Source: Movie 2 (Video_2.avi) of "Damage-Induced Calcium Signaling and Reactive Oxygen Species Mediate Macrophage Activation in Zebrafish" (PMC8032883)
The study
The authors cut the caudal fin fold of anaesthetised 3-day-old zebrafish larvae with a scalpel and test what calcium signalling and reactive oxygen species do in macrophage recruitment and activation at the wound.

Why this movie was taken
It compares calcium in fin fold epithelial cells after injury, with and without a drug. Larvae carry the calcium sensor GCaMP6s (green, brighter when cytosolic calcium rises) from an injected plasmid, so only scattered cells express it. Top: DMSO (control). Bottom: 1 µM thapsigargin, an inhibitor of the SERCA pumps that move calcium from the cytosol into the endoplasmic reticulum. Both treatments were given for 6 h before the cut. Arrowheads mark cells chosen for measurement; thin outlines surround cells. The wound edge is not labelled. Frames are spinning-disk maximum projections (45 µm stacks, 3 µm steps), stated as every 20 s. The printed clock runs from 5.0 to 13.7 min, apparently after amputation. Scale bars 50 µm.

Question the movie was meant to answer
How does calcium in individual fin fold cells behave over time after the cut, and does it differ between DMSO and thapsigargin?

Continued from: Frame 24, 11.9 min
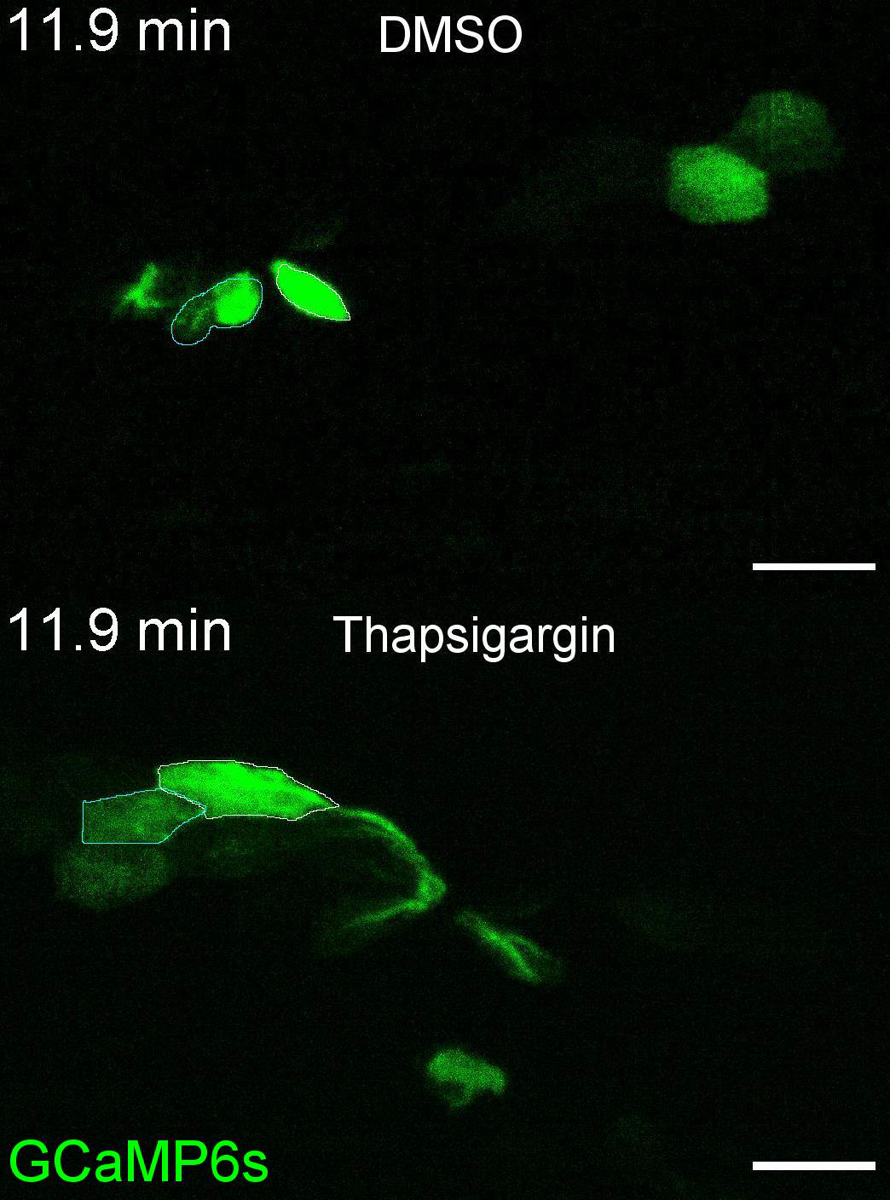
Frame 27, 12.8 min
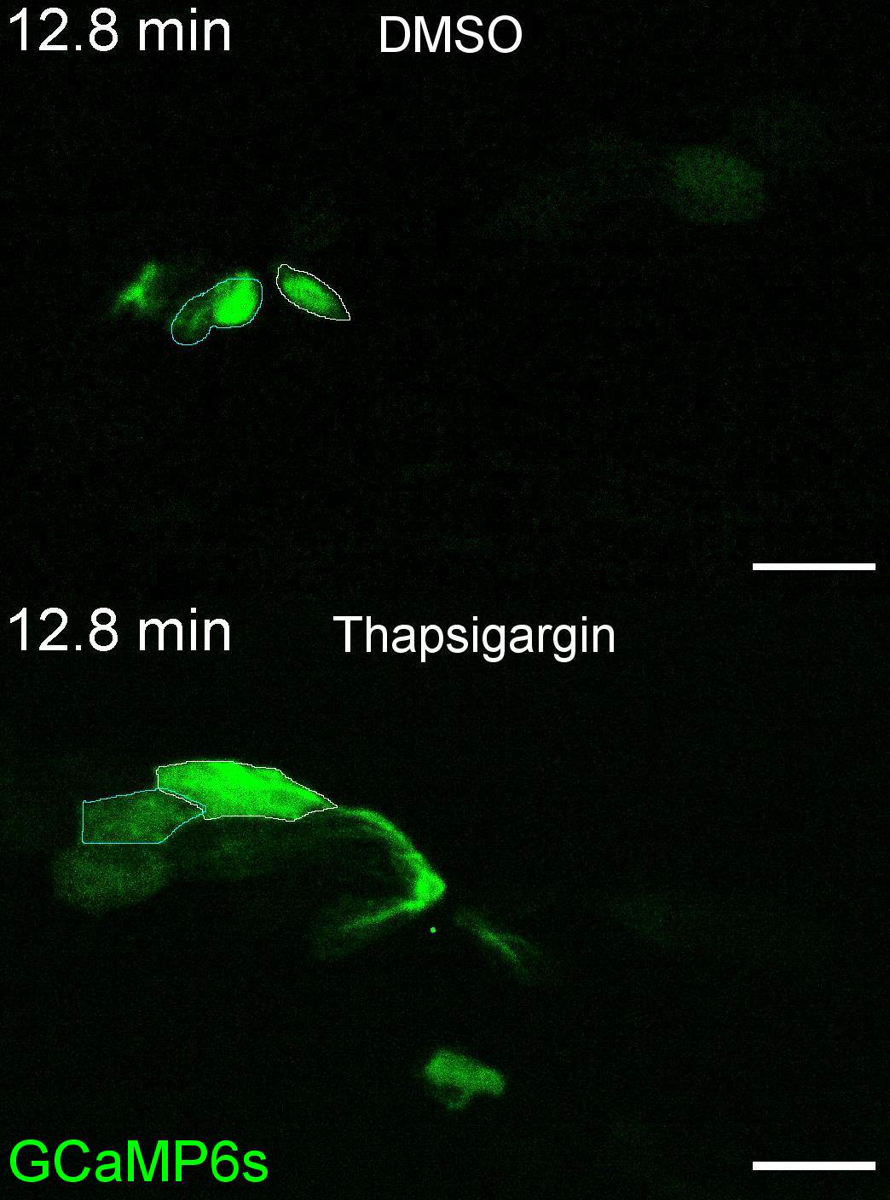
In DMSO, the spindle-shaped cell finally clears its calcium. GCaMP6s stays saturated through 12.2 min, then falls by 12.5 and further by 12.8, first at the cell's tapered ends, which may simply be thinner. The plateau was therefore one prolonged or fused response rather than a permanent loss of recovery; plasma membrane pumps and SERCA probably now outpace supply. The distant pair also clears, the farther cell to near darkness, over about a minute.

Meanwhile the marked neighbour's bright lobe dips at 12.2 and recovers by 12.5, as the spindle cell falls, while the unmarked cell beyond it settles without recovering. The opposition between lobe and spindle cell argues against bleaching or a shared focus shift, and favours calcium cycles set cell by cell. The lobe's brief dips are barely resolved at this frame interval, so faster oscillation could be missed.

Under thapsigargin, both marked cells change little. The narrow profile that brightened at 11.9 fades again, while the tip of the curved profile nearly doubles its signal at 12.2 and holds it through 12.8, with little change in the adjoining arm. That local rise could be calcium entering or released there, or a tissue shift, but neither marked cell pulses.

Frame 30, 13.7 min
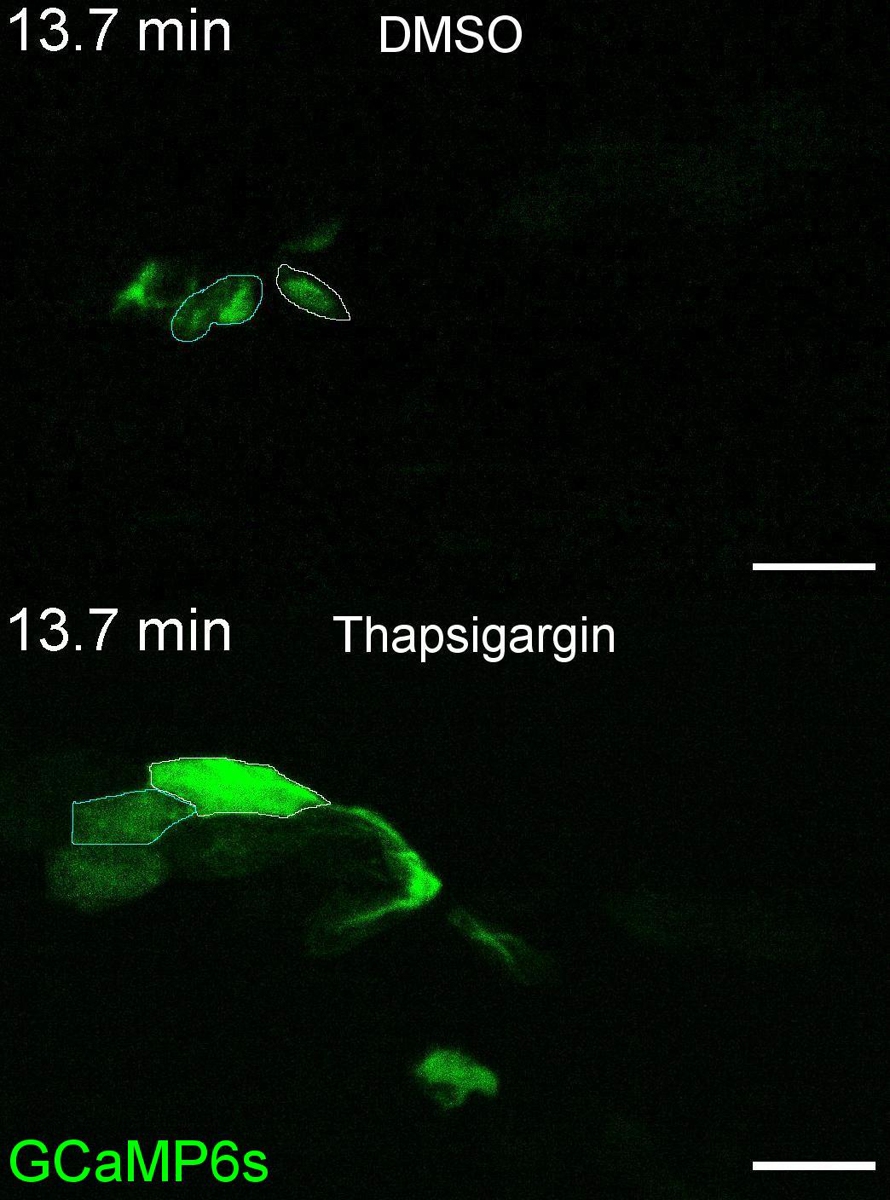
In DMSO, the marked cells approach a shared low, but the tissue is not quiet. The neighbour's bright lobe loses much of its GCaMP6s signal by 13.1 min, more by 13.4 and no more after that, so its long elevation was reversible. The spindle-shaped cell declines more slowly, and the distant pair fades. Meanwhile the faint cell beside the spindle cell fires again at 13.1 and largely clears by 13.4, showing that calcium can still be mobilised while its neighbours recover.

Under thapsigargin, the brightest marked cell gains a few percent by 13.7, staying well below its 5-min level, while its touching marked neighbour stays nearly steady. A small calcium rise is possible, although tissue shift could contribute.

Over the movie, control cells repeatedly raise and clear calcium out of phase, while the marked thapsigargin cells change slowly. This fits SERCA-dependent refilling: in wounded corneal endothelial monolayers, a SERCA blocker left many cells responding but few oscillating [PMC6409003]. Saturation, few cells and the unmarked treated cells' abrupt rises prevent concluding that thapsigargin abolishes signalling.

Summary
Fin fold epithelial cells keep cytosolic calcium low with plasma membrane pumps and SERCA; damage signals can raise it through entry or IP3-driven ER release, and SERCA refills the store. The movie starts 5 min after the apparent cut, so the first response is missed. In DMSO, the spindle-shaped marked cell rises abruptly near 5.9, 7.7 and 10.1 min, coming down partly after the first rise and further after the second. The third passes into a plateau that clears from 12.5 min. Its marked neighbour rises and falls on a different schedule, and two adjoining cells 175 to 210 µm away flare at 11.6 to 11.9 min, then fade. Under thapsigargin, the dimmer marked cell makes one slow rise of about 40%, peaking near 6.2 min, then declines; the brighter one starts saturated, dims until about 9 min, then stays nearly flat. One unmarked treated cell climbs slowly, flares from one end at 8.3 min and is back to its pre-flare level by 8.9; the faint cell next to it does the same more weakly at 8.9 to 9.2. Repeated pulsing with working SERCA fits store release and refilling, though rhythmic entry could also contribute.

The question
The movie answers partly. Control cells raise and clear calcium repeatedly and out of phase: the spindle-shaped cell is bright at 6.5 min, partly raised at 9.5, saturated at 11.9 and dim at 13.7, while its neighbour's bright lobe follows another course. The marked thapsigargin cells change slowly across the same frames, without abrupt pulses. Patterns therefore differ in the marked cells, in the direction expected if repetition needs SERCA; in wounded corneal endothelial monolayers a SERCA blocker likewise left many cells responding but few oscillating [PMC6409003]. However, the rises at 8.3 and 8.9 min show that abrupt events survive the drug. Each condition shows one field with few chosen cells, saturation can hide rises, expression varies, and there is no pre-wound baseline or uncut control.

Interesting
1. Close DMSO cells cycle out of phase, most clearly at 12.2 to 12.8 min. Each cell may set its own release and recovery cycle, with weak coupling. I am fairly confident of the phase difference, less of its cause. Faster imaging with uniform GCaMP expression, plus IP3 receptor or gap junction block, would test it.

2. The DMSO spindle-shaped cell shifts from separate pulses to a plateau lasting about two minutes before clearing. Stronger IP3 signalling or sustained entry could fuse pulses. I am moderately confident, because saturation hides the peak. A lower-affinity or ratiometric sensor, with Orai or purinergic receptor block, would separate these.

3. Two adjoining unmarked thapsigargin-treated cells each fire once, starting at the end nearer the curved profiles, and the signal then evens out along the cell within one or two frames. Local entry, residual ER calcium or a thapsigargin-insensitive store could supply it, and the flare at 8.3 min clears within about 40 s, so clearance need not depend on SERCA. The local start is clear, but its source is a guess. Imaging ER calcium alongside cytosolic calcium, with external calcium removed, would test it.

